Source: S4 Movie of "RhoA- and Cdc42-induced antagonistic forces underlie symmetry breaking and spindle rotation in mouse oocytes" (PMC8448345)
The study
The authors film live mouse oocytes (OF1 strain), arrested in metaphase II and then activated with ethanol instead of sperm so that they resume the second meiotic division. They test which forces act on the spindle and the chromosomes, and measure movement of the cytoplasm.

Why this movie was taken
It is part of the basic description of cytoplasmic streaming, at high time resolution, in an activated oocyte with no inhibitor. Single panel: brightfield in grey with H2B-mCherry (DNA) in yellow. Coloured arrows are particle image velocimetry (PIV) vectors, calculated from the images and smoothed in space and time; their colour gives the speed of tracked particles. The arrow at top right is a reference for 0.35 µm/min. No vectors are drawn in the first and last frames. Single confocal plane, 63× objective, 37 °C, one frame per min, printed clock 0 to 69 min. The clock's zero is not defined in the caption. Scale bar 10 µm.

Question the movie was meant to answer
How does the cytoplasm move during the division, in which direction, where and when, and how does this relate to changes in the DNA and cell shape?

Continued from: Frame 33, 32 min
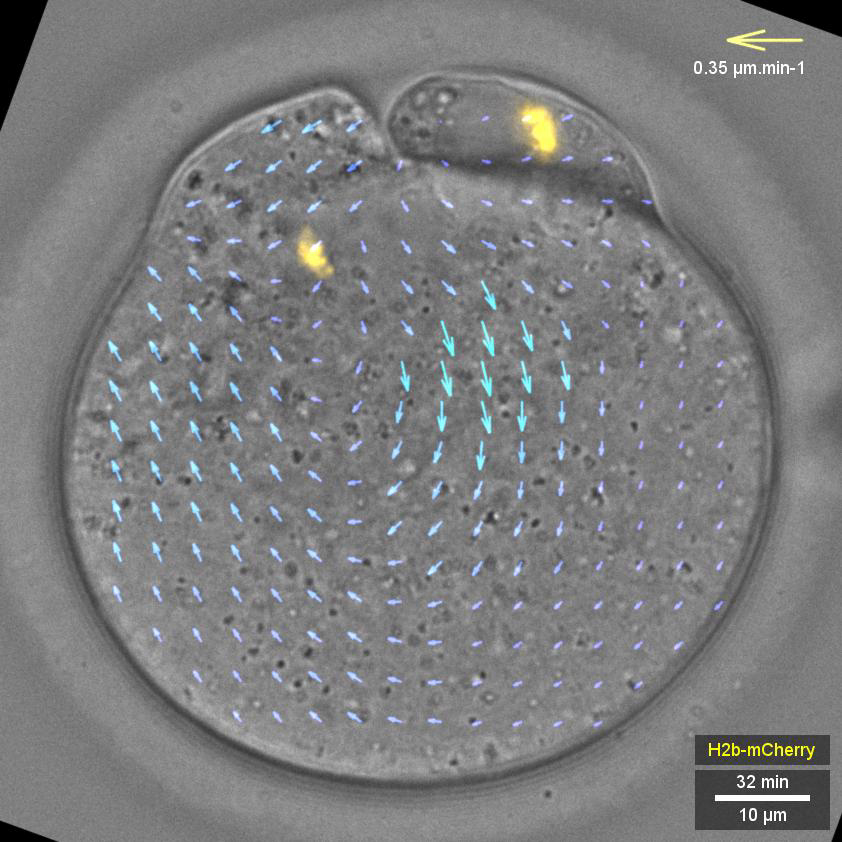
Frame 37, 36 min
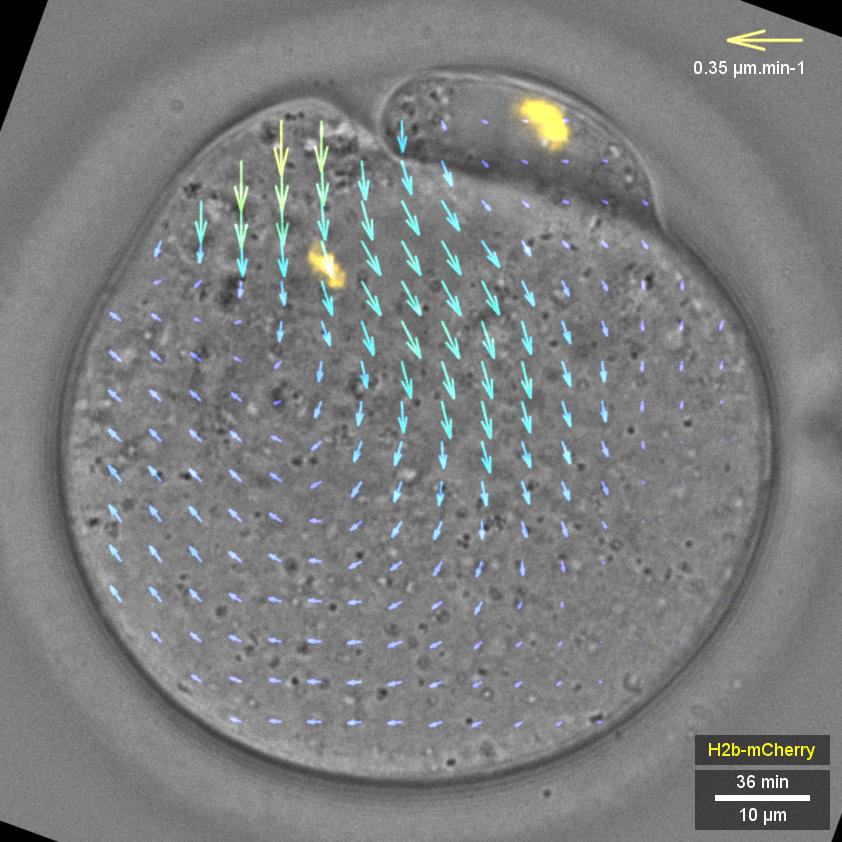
The egg is now retracting the bulge over its internalised chromatid set, and this drives the main inward flow. The bulge loses about 1 µm of height, and its steep wall beside the polar body relaxes into a broad slope. Its cytoplasm turns from flankward to straight inward, reaching about 0.24 µm/min by 36 min and merging with the central stream, now longer and close to 0.2 µm/min. Renewed tension in this cortex probably squeezes cytoplasm out, perhaps because Ran-GTP signalling to it weakens as chromatin leaves; neither is labelled. Climbing flow on the adjacent flank slows and turns outward, consistent with the flank filling as the bulge empties.

The set moves about 2 µm inward and toward the midline, tilting the axis to about 33°, with separation nearly constant near 27 µm. Vectors at 36 min run with it, but granules around it hardly move for most of the interval, so streaming can have assisted little so far and spindle rotation remains the better explanation. The future polar body barely moves and shows little internal flow, suggesting mechanical isolation but not proving closure.

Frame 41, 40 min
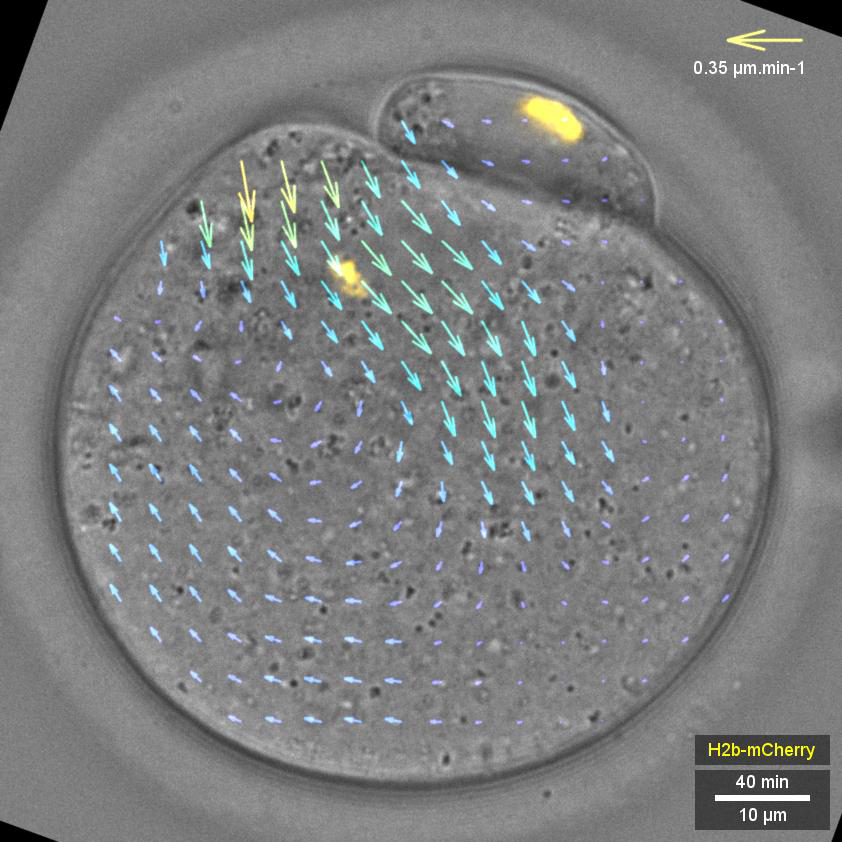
The egg is flattening the bulge over its internalised chromatid set faster, completing much of the return from two protrusions to one. The bulge loses about 2.5 µm in height, mostly in the later part of the interval, becoming a low dome that meets the flank smoothly. Inward flow beneath it strengthens from about 0.25 to 0.29 µm/min, which fits cortical tension squeezing its contents out, probably through actomyosin.

The stream now slants toward the opposite side beneath the polar body. Its return along the bulge-side flank strengthens, and weak cortex-directed flow reappears on the other flank, so a lopsided double circulation is re-forming.

The set moves about 2.5 µm, mostly toward the midline, tilting the axis from about 33° to 38° while separation stays near 27 µm. It moves broadly with the stream, but more sideways and faster than the smoothed vectors. Flow may therefore assist, alongside spindle rotation. The future polar body stays largely quiet; closure remains unproven.

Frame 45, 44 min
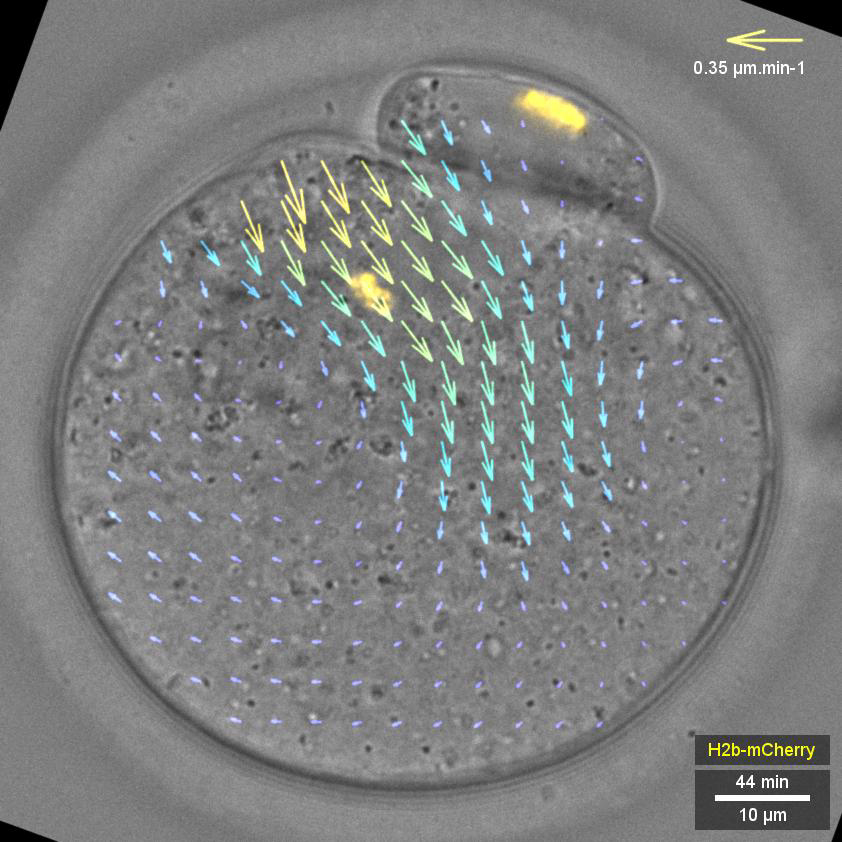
The egg has nearly merged the retracted bulge back into its outline, and the inward flow this drives now sweeps around the internalised chromatid set. The dome loses about another 1.5–2 µm, peak speed holds near 0.3 µm/min and fast flow spreads toward the polar body. Local flow around the set rises to about 0.23 µm/min, and the central stream lengthens and straightens. Contractile cortex probably still drives it, with the strongest pull shifting toward the polar body's edge.

The set moves nearly 3 µm inward and toward the midline. Separation stays near 27 µm as the tilt grows from about 38° to 45°. Flow is still slower and steeper than its path, so it probably assists rather than explains this movement.

Return flow weakens on the bulge side, while the opposite flank begins feeding inward below the polar body. Strengthening vectors at the polar body's near edge could be smoothing across its boundary, so they do not demonstrate exchange through an open neck.

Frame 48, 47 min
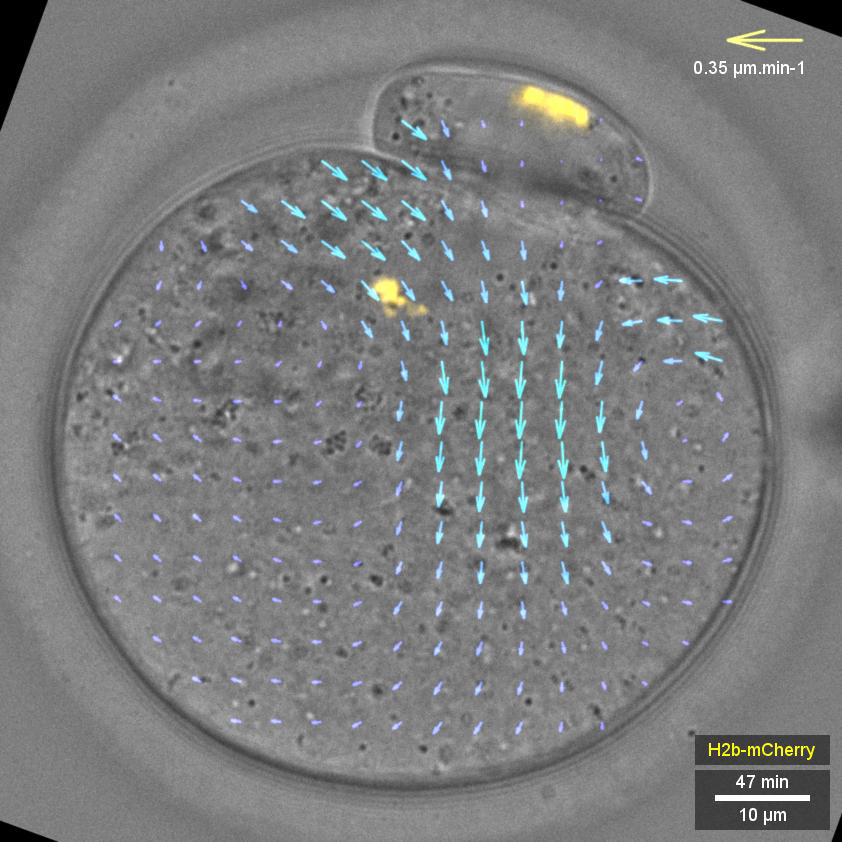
The egg has finished absorbing the bulge over its internalised chromatid set, and its flow shifts from emptying that bulge to a more balanced circulation converging beneath the polar body. The dome loses its last 1 µm or so, and the inward flow beneath it falls in the vectors from about 0.3 to 0.14 µm/min, turning to run along the cortex toward the polar body. Inward flow thus weakens as the bulge disappears, which supports retraction as its driver.

The central stream weakens less, from about 0.2 to 0.16 µm/min, and points nearly straight inward. The opposite flank now feeds it at about 0.14 µm/min from beside the polar body's far edge, where a sharp cleft deepens and draws in by about 1–1.5 µm. This is probably the far side of the division furrow: in other activated eggs, the midzone of the rotated spindle induces furrows on both shoulders of the bulge [PMC3179692]. Its contractility would help sustain the stream.

The internal set moves about 2 µm toward the midline with almost no descent, tilting the axis from about 45° to just under 50°. Granules around it run in nearly the same direction at about half its speed, so streaming may now assist it, though spindle rotation is still needed. An extension of chromatin points toward the stream, perhaps stretched by shear or entering this plane.

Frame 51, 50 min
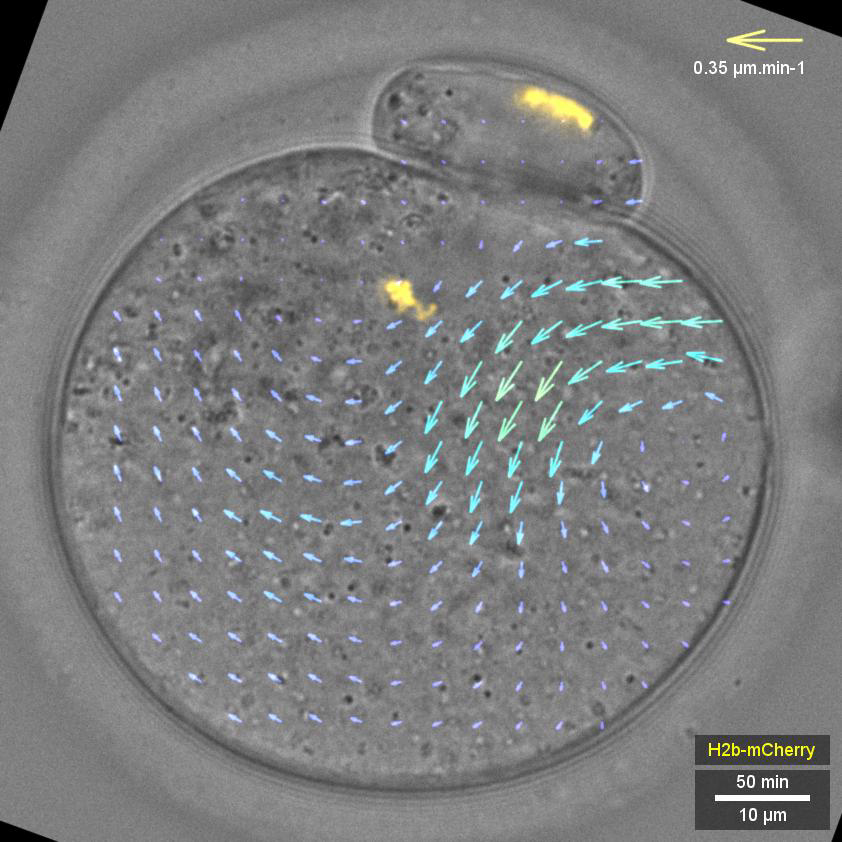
The egg has switched the source of its inward stream: the flank beyond the polar body now supplies it, while the former bulge region falls quiet. Flow from the absorbed bulge has largely faded by 49 min, again supporting retraction as its driver. Opposite-flank flow rises from about 0.14 to 0.2 µm/min, bends below the polar body and reaches about 0.22 µm/min, shortening and slanting toward the former-bulge side. There cytoplasm climbs faster, so one broad, lopsided circulation replaces the balanced pattern. The polar body's far edge draws in by up to 1 µm and the adjoining egg cortex seems slightly flatter, so contractile activity has probably shifted to this side.

The internal set moves about 1.5 µm toward the midline and barely deeper, adding only 2–3° of tilt; separation stays near 26 µm. Nearby flow is now negligible or directed oppositely, so streaming cannot carry it. Slow residual spindle rotation, probably through its link to the polar body, fits better.

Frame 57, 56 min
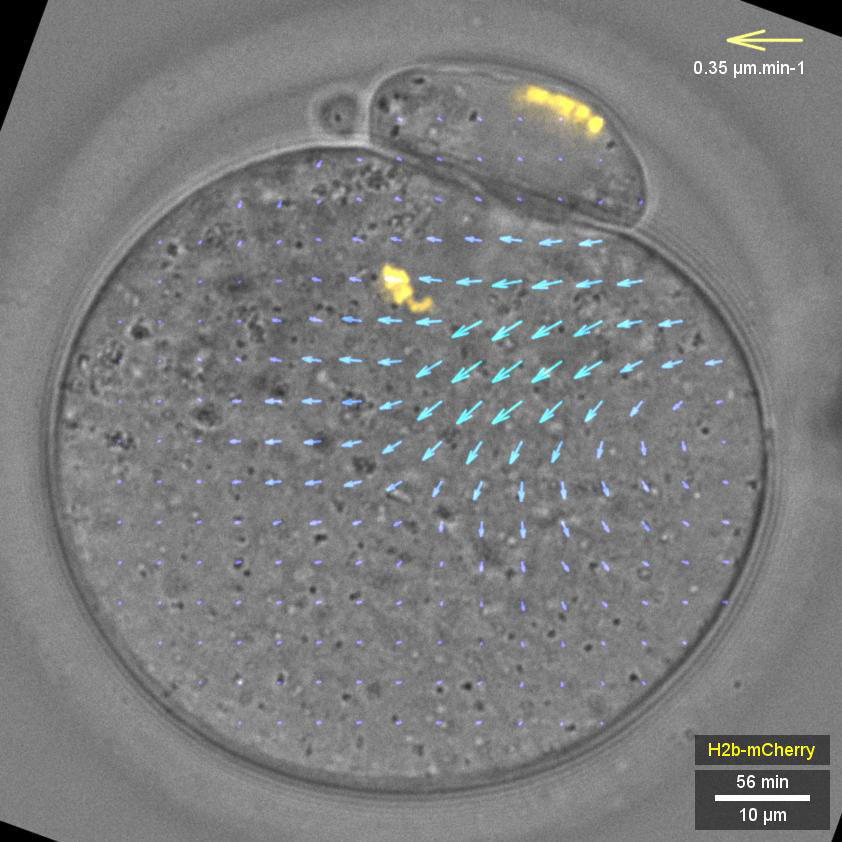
The egg's rotation has apparently ended and its streaming is running down. The internal chromatid set stops moving toward the midline and drifts about 1 µm back toward the cortex. Separation stays near 26 µm while the tilt eases by a few degrees. Cytoplasm now crosses the set sideways at about 0.1 µm/min, roughly perpendicular to its drift, so streaming is not carrying it.

The flank stream peaks near 0.25 µm/min at 51 min, then slows to about 0.16 and turns sideways beneath the polar body. Climbing flow on the former-bulge flank and deep flow fade by about 53 min, opening the in-plane loop. The polar body's far edge also stops drawing in, so cortical contractility there has probably relaxed.

The polar body's base resolves into a sharper, double-contoured boundary, favouring closure without proving it. Its chromatin lies stretched along the outer membrane and looks lumpier. A round body about 5 µm wide appears beside it at 55–56 min, either a bleb or a fragment drifting into this plane.

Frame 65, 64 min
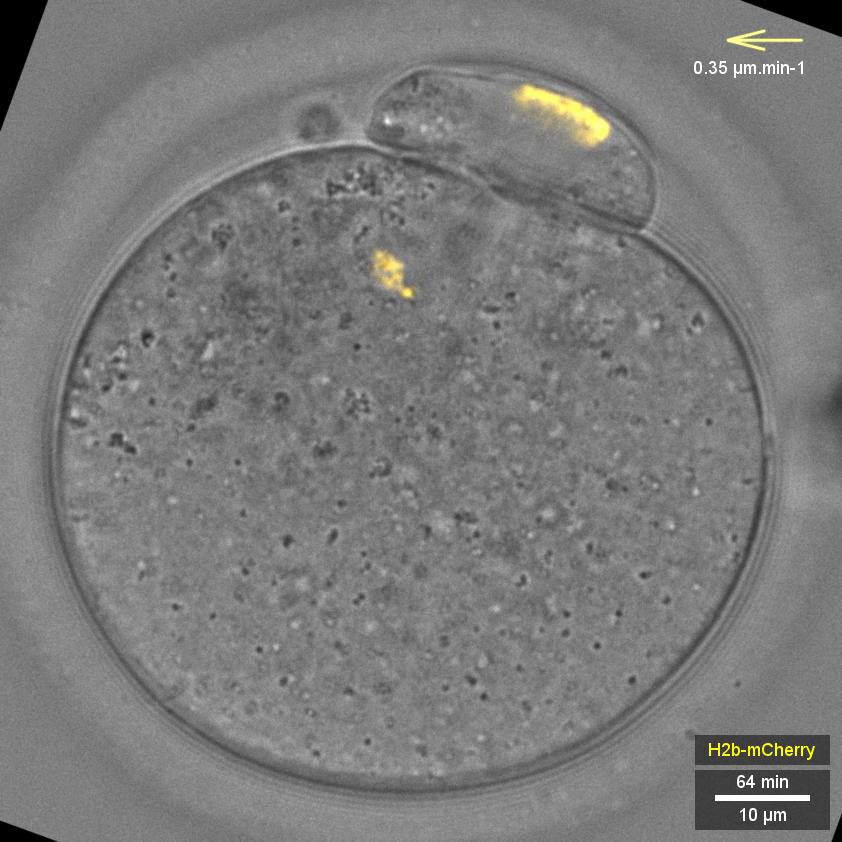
The egg's streaming is dying away as it leaves meiosis II. The flow crossing beneath the polar body falls from about 0.16 to 0.1 µm/min by 59 min, and little remains at 63 min beyond a brief, weak inward pulse at 61. Vectors are omitted from the final frames, so their absence at 64 min does not prove arrest. The cell outline hardly changes, so cortical contractility has probably subsided.

The internal chromatid set drifts another 1.5–2 µm, toward the cortex and away from the midline. Around 59–60 min the local flow runs partly the same way but more slowly, so a gentle push or relaxation of the spindle remnant is possible. Tilt eases by about 5°, with no further rotation.

This set's H2B-mCherry signal dims and turns patchy while the polar body's chromatin merges into a smoother band. Early decondensation before pronucleus formation is plausible, but a focus shift could also explain it, and no nucleus is visible. The round body separates from the polar body, favouring a loose fragment over a bleb.

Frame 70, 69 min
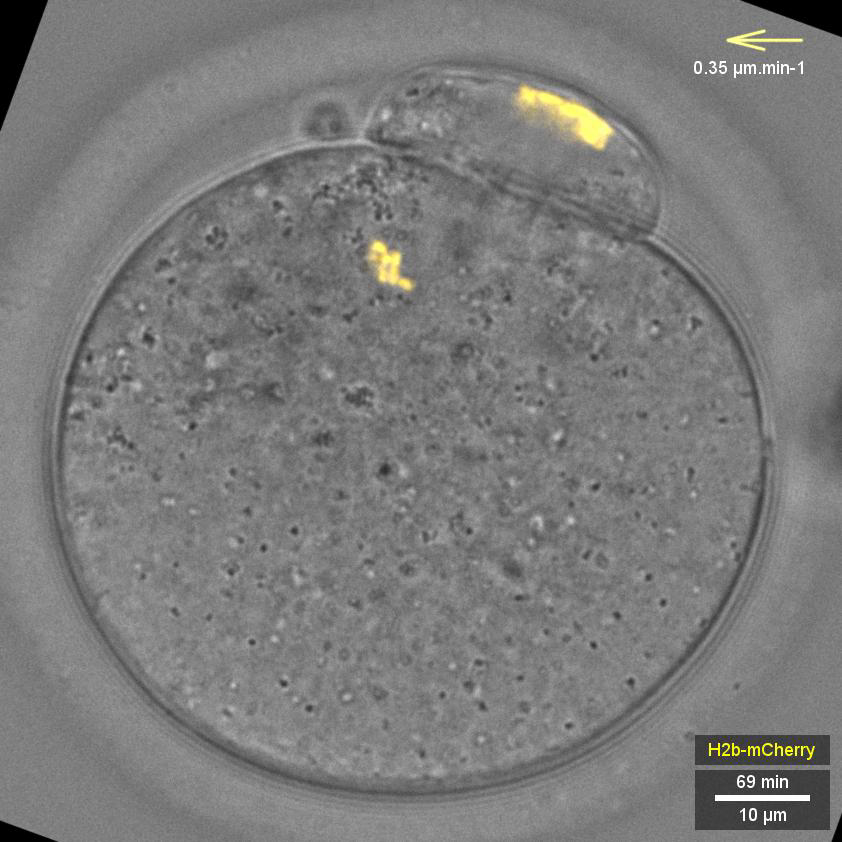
The egg has settled after meiosis II, with one chromatid set in a polar body and the other retained inside; neither cell visibly changes shape much. The internal set drifts a little under 1 µm toward the cortex, its separation from its sister holding near 25 µm. A granule cluster deeper in the cell creeps the same way by a similar amount, so slow relaxation may carry both. Vectors are absent, but central granules sway inward by under 1 µm until about 67 min and then largely back, so no sustained stream remains. This is consistent with streaming depending on the cortical activity of division.

From 67 min the internal set's H2B-mCherry signal becomes brighter and resolves into distinct clumps. This weakens my decondensation suggestion: the earlier dimming was more likely a focus shift, and no pronucleus is visible.

The boundary between polar body and egg straightens into several nearly parallel contours. Two apposed membranes are plausible, further favouring closure, but overlap through depth could look similar, so abscission remains unproven.

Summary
The activated mouse egg segregates its chromatids, lets two cortical bulges compete, and keeps one as a polar body. Anaphase is under way at 0 min, with the H2B-mCherry-marked sets about 5 µm apart and the spindle parallel to the cortex. The sets reach about 20 µm by 15 min, when a furrow 5 µm deep separates two bulges and cytoplasm streams inward. From 15–18 min the axis between the sets tilts. One set rises into its bulge while its sister sinks, and the tilt reaches about 23° at 27 min and slightly over 50° by 50 min. The sinking set's bulge swells until about 27 min, retracts from 32 min, collapses mainly at 37–46 min and is absorbed by 47 min, leaving one polar body, whose far edge also draws in (44–50 min). Streaming then fades, and the internal set drifts slightly back toward the cortex. Spindle elongation and rotation probably move the chromatids, while actomyosin probably drives furrowing, retraction and streaming; neither spindle nor actomyosin is labelled. Complete abscission is not demonstrated.

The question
The movie answers this partly: clearly for flow pattern and timing, weakly for cause. At 0–4 min, before any vectors are drawn, central granules still move toward the spindle-side cortex at 0.3–0.4 µm/min, then nearly stop. From 8–9 min the flow reverses: as the cortex folds between the sets, cytoplasm streams inward and returns along the flanks. Smoothed vectors reach about 0.26 µm/min at 15 min and nearly 0.3 at 18; individual granules reach about 0.7 µm/min at 13–16 min. This weakens during rotation, while flow fills the sinking set's bulge (27 min). A second inward stream accompanies bulge retraction, peaks near 0.3 µm/min in the vectors at 40–44 min and turns along the cortex as the bulge disappears (47 min). A last stream from the flank beyond the polar body peaks at about 51 min, as its far edge finishes drawing in, then fades. Flow thus tracks cortical shape better than chromatid movement. One egg, one plane and smoothed vectors, without inhibitors, cannot establish the driver.

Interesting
1. The internalised set sinks at about 0.5 µm/min (23–36 min) while granules around it hardly move. At 36–47 min they run with it at no more than about half its speed, and at 47–50 min it keeps moving through nearly still cytoplasm. Spindle rotation probably moves it, with streaming assisting at 36–47 min; I am fairly confident that simple drag fails before and after. Labelled microtubules with three-dimensional tracking, and laser-cutting the midzone, would test this.

2. The sinking set's bulge swells before retracting, after its chromatin has already begun to leave. Fading Ran-GTP signalling could dismantle its actin cap and let cortical tension recover late. In other ethanol-activated eggs Cdc42-GTP marks both protrusions and later only the polar body [PMC3690527], and in this study's F-actin movie the cap over the losing bulge fades as it flattens. The sequence is clear, the mechanism speculative. Imaging Ran-GTP, F-actin and myosin II together, and holding chromatin near the cortex or perturbing Ran, would test it.

3. The polar body's chromatin turns from roughly upright and 6 µm long (27 min) to a band stretched along the outer membrane, 9 µm long at 47 min and 12 µm by 64 min, while its sister stays a clump of 4–7 µm. Cortical tethering, spindle pushing or confinement could flatten it. The shape difference is clear in this plane, the cause unknown. Volumetric imaging with actin and microtubule labels, followed by late depolymerisation of each, would distinguish these.

